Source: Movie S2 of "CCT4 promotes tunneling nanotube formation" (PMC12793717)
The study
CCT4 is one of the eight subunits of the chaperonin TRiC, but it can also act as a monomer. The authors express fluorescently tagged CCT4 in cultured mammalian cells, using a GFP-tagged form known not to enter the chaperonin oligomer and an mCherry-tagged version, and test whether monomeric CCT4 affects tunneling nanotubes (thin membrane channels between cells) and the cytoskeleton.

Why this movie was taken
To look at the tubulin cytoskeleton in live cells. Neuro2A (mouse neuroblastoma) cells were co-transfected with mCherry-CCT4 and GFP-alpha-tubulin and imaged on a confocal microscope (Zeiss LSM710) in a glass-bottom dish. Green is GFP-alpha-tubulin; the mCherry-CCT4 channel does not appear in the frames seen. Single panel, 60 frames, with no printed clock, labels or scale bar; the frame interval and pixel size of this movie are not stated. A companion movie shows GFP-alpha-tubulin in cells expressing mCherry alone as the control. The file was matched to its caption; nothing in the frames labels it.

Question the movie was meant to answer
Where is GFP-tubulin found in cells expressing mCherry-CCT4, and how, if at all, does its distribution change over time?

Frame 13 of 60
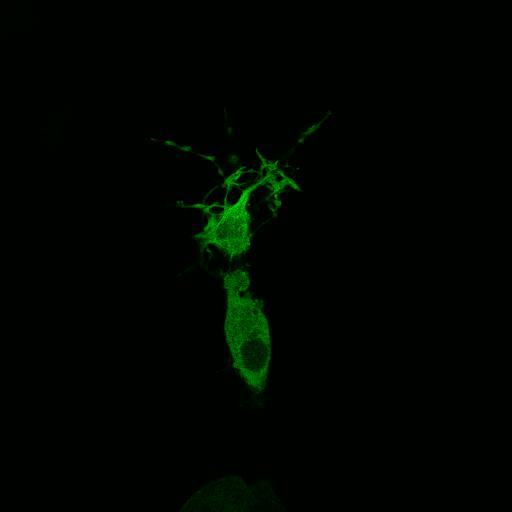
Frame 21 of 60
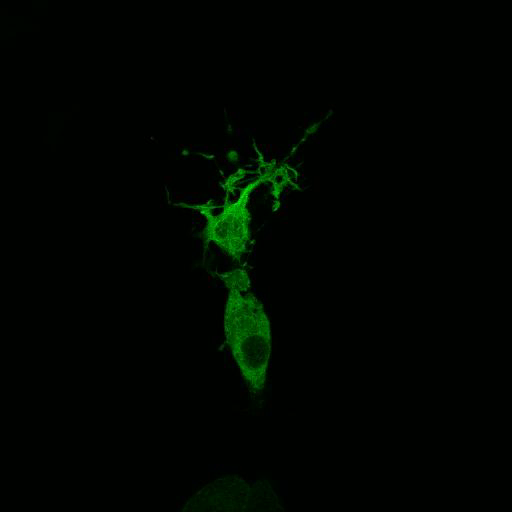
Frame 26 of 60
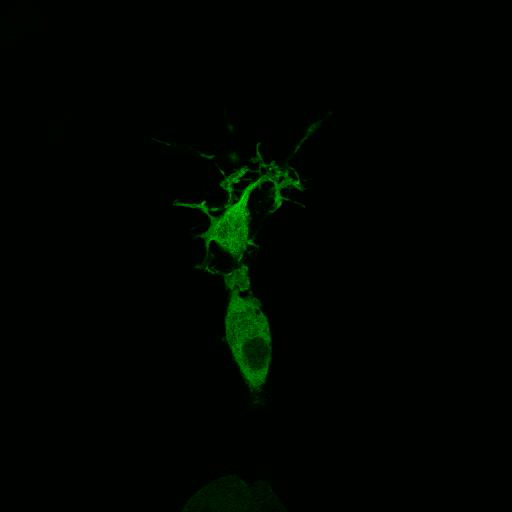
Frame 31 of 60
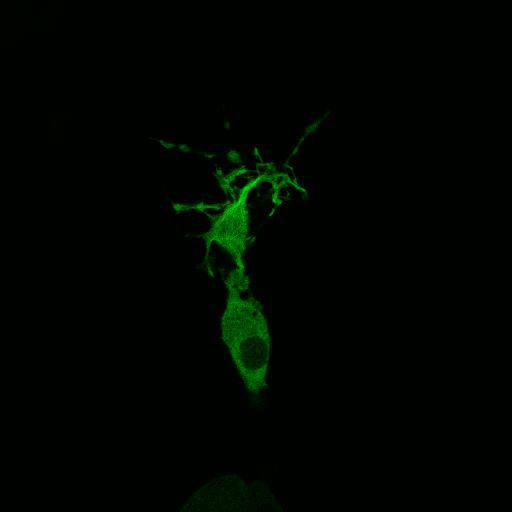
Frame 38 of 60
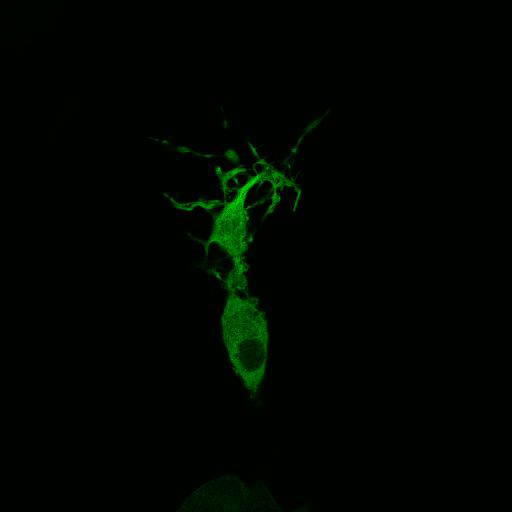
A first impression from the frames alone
A cell repeatedly links its arbor to its own flank along nearly the same path. The frames show a thin tubulin-containing thread along this line in three separate periods (about frames 11-20, 26-37 and 48-54), each aimed at the same branch, with a flank spike near its lower end. Random filopodial probing would be expected to vary more in route. One inference is that a membrane tether persists throughout and tubulin or a microtubule enters it only intermittently, so the apparent making and breaking is filling and emptying. A persistent thread crossing the focal plane, or a retraction fibre left on the substrate, are the main alternatives. A same-cell nanotube-like link matters here because tunneling-nanotube counts assume that links join different cells.

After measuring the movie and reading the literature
Cell repeatedly touches its own branch with spikes
In one mouse neuroblastoma cell, a thin tubulin-filled thread between the cell's side and its own overhanging branch appeared in three main periods; in one of its three formations two spikes grew toward each other and met, while the other two do not settle whether the cell makes new contacts or refills or refocuses one lasting thread.

The deciding tests, a membrane marker and z-stacks in this cell, do not exist, so what makes the thread come and go is not settled here.

What is seen is firm but small: one cell, one site, three main periods. The cell expresses mCherry-CCT4 and GFP-tubulin and has a spiky arbor that hangs beside its own body. A thin tubulin-containing thread joins the arbor to the flank in frames 11-22, 27-37 with a dip, and 50-54, and passes a strict line test in 31 of 60 frames. With stage drift removed, its mid-point agrees between periods to 1.5 px while its tilt turns from 47 to 60 degrees. The route is not exclusive: curved threads appear in frames 3-9, a bowed link in 43-47 and a fork in frame 36.

The reader proposed a lasting tether that fills with tubulin and empties. I checked all three formations and losses along the thread. In one formation (frames 47-51) two ends grow toward each other and meet. In another (10-11) the thread extends from the branch. In the third (25-27) the whole line brightens, with no tip resolved. Two losses (37-39, 54-57) proceed from one end, but the first (19-23) dims along the whole line. So touching spikes are directly visible once, supported in part by others, and contradicted or left open by the whole-line changes. I put contact and withdrawal of the cell's own spikes at about 60%.

Focus is the strongest rival, about 20%. In frames 1-38 thread contrast goes with upper-body sharpness (rho 0.42) and against the brightness of two distal structures (-0.38, -0.44). These links do not survive detrending, and sharpness inside the upper body and in the lower cell shows none. A lasting tether is about 12%: no ridge remains in averaged frames 23-24, but compression hides signal below about 4-5 grey levels.

The other three movies are not fair tests: the one control cell is not spiky, and the two nanotube movies show links between cells. No role for CCT4 can be claimed.

The source paper reports tubulin-containing protrusions but no same-cell links, in any of its figures. Its nanotube count scored links to neighbours more than 20 um away, so this event does not challenge it. Filopodia that repeatedly protrude, touch and retract are known in cultured neurons (PMC3788765). What remains new is one more example, apparently within one cell.

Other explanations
1) One thread of tubulin leaving and re-entering the focal plane, about 20%. For: single plane; whole-line dimming in f19-23 and f25-27; over f1-38 thread contrast is correlated with upper-body sharpness in a fixed box (rho 0.42, p 0.009) and negatively with the blob (-0.38, p 0.02) and right beaded process (-0.44, p 0.005). Against: across all 60 frames only the fixed-box sharpness correlation remains (0.28, p 0.03); none survives detrending (p 0.2-0.97), sharpness inside the upper body (rho -0.12) and lower cell (0.08) is unrelated; formation 3 shows facing ends. Slow refocusing or cell movement during f1-38 is thus possible.
2) Persistent membrane tether with tubulin entering intermittently (reader's inference), about 12%. For: repeated mid-point; whole-line change in f25-27; end-wise advance could be filling. Against: no ridge in averaged f23-24 (3.8 on the line, 3.5-4.0 beside); f39-42 only 5.0 against 3-4.4; fork and route changes. A tether dimmer than the codec floor is not excluded.
3) Retraction fibre on the substrate, about 5%. It should not brighten again, bow or fork; no z-information to test it.
4) Codec or noise artefact for the thread itself, about 3%. The ridge crosses block edges obliquely and persists over consecutive frames; block flattening does cut its faint ends.

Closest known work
Nearest opened: PMC3788765, cultured rat hippocampal neurons. Same: filopodia protrude repetitively, contact each other transiently, then detach and retract. Differs: neurons; most contacts last at least 1 h; protrusions arise from different sites; the passages read do not say whether partners belong to one cell; no tubulin label. Left as new: only that in one CCT4-expressing Neuro2A cell a tubulin-containing link of this kind recurs three times near one mid-point, seemingly within one cell.
PMC13237313 (opened): review; filopodia-like extension and double filopodial bridges between cells. Same: two protrusions forming one thread. Differs: between cells.
PMC8578507 (opened): raised CCT-delta (CCT4) monomer induces actin-containing protrusions needing p150Glued, prevented by nocodazole. Differs: no contacts described.
PMC12793717 (source, opened).
PMC2959082 and PMC9562025: search openings only, not opened.

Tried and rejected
Wide-band kymograph: contaminated by other strands and the cell edge, not used. First focus test understated the negative correlations of f1-38; rerun with sharpness and detrending, and the focus rival was raised. The first draft generalised from the f47-51 event; the longitudinal profile of all three formations and losses did not support that, so the claim was narrowed. Branch-tip tracking jumps between strands after f50 and is used only at f37-39. Literature searches for same-cell loops or self-contact found no direct match. No seconds or micrometres: neither scale is given.

